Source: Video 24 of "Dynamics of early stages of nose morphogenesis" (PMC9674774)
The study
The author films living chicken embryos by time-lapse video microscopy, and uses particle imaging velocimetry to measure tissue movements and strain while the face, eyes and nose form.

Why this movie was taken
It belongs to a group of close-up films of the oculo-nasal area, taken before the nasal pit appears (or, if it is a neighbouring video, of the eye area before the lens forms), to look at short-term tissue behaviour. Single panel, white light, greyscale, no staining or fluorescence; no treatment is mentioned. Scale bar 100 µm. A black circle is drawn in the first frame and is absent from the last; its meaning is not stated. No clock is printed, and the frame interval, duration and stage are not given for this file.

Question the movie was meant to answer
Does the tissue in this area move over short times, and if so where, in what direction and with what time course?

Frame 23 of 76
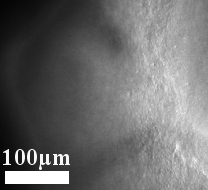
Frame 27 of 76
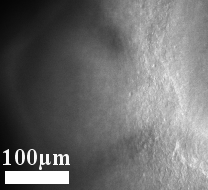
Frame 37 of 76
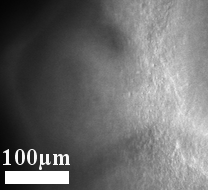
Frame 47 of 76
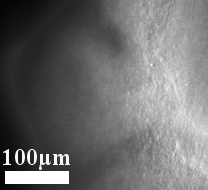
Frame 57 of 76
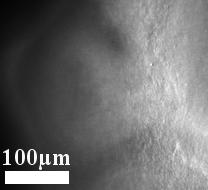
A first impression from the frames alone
One abrupt, coherent, almost fully reversible contraction before any pit exists. Seen: after 23 quiet frames, ectoderm on opposite sides of the patch moves inward. By the notes' measurements it shortens by about 4%, peaks at frames 30-31, then returns more slowly until about frame 66. Opposed motions and a local gradient argue against drift. Inference: a brief active pull followed by viscoelastic recoil, with no ratchet to keep the shape. An all-at-once twitch of this kind is unexpected in non-muscle tissue that later folds slowly.

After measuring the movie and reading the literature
Skin beside the future nose twitches once
In one living chick embryo, probably before the nose pit forms, a patch of tissue roughly 100 µm across shortens by nearly 5% within about eight movie frames and then slowly springs back, an event of the kind that the paper itself reports and plots as a contraction twitch.

What cannot be tested comes first. This film has no fixed-tissue control, inhibitor, or calcium or myosin signal, and it holds one event in one embryo. Cause and mechanism therefore stay inferred.

The event itself is real. After 23 quiet frames, tissue on opposite sides of the circled patch moves inward. Above it, 9 of 12 independent patches move inward and none outward; below it, 6 of 6 move inward. The line across the patch shortens by 4.6% at frames 30-31, against quiet noise of 0.07%, and is back to zero by about frame 67. Shortening is local, mostly along one axis, and the tissue just below is slightly stretched. A stage knock or magnification change would not do that. Frame 28 is blurred, but -3.4% was already reached at frame 27. Against a tidy picture, tracking is less sure inside the patch at peak, and a narrow band stays compressed until about frame 60.

The best reading is an active local contraction with slower recovery, about 75% likely. Some of the shortening may be inward flexing seen in projection, because the author says these twitches bend the surface inward.

The first reader's interpretation is only partly supported. 'Active pull' fits; 'viscoelastic recoil' was not tested. 'All at once' holds to within about three frames; a hint that outer tissue leads was not confirmed in independent patches (p 0.09 to 0.76). 'Endogenous' is the author's word, but the embryos were dissected and filmed in PBS, and in frogs lysate or ATP provokes similar brief contractions through myosin (PMC12516192).

It is not new. The source paper reports sporadic contraction twitches before nose formation, plots two with the same fast 4-5% fall and slow relaxation (Fig. 11A), and captions Video 24 as such a twitch. If this is Video 24 at 30 minutes, onset at about 9.5 min matches the star in Fig. 11B left. The later deep movement fits the arrow, but is clear in only one of four bands. Figs 9 and 10 show a slower, later movement.

Repetition rests mainly on the paper's plots. In my hands Video 23 shows a noisy dip, an earlier fit there did not recover, and Video 25 shows no clean twitch.

Verdict: a correctly seen, real event that the source paper already reports; only an in-plane strain trace of this film is added.

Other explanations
1) Twitch provoked by the preparation (about 35% as trigger): embryo cut out, amnion torn off, filmed in PBS; Xenopus epithelium contracts and recoils in about 2 min after cell lysate or ATP (PMC12516192). For: similar course. Against: a different animal, and no stimulus is recorded at frame 24. Untested. 2) Stage drift or knock (under 2%): against, opposed local motion. 3) Focus or magnification change (under 5%): for, frame 28 is blurred and brightness shifts slightly; against, strain changes sign in space, and -3.4% is reached by frame 27, before the blurred frame. 4) Inward flexing seen in projection (about 30% that it contributes materially): for, the paper says twitches flex the ectoderm inward; one view cannot separate it. 5) Pull from deeper tissue (about 10%): deep bands move only about 0.5-1 µm around the twitch, not clearly above their own noise, and more after frame 60; this is weak evidence against. 6) Heartbeat or muscle (about 3%): a single slow event; established knowledge, not tested.

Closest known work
Nearest: PMC9674774 (source, opened): same phenomenon, same amplitude and shape, very probably this film; what is left as new is only an in-plane strain trace of this event, which adds detail, not a finding. PMC12516192 (opened): transient, recoiling, myosin-dependent contraction of Xenopus embryonic epithelium; differs in being provoked by lysate or ATP, in a frog, and about 2 min long. PMC8993754 (opened, passages only): the same group's biaxial tension model, states that forces are excitable; no twitch trace in the passages read. PMC5317010 and PMC4510484 (not opened): calcium spikes in fly epithelia, leads only.

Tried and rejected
Drift, duplication, focus and uniform magnification as the cause: tested, rejected. Outer-first timing: suggested by a check, dropped after a check. Phase correlation failed in this software version, replaced by normalised cross-correlation. Video 23: point pairs jumped by several percent vertically, only 4 good grid points near the circle with a vertical shortening that did not recover; dense flow gave a dip from about +1 to about -1% at the circle with a noisy map. Video 25: no clean step. Literature searches for spontaneous ectoderm twitches outside this group found nothing closer.

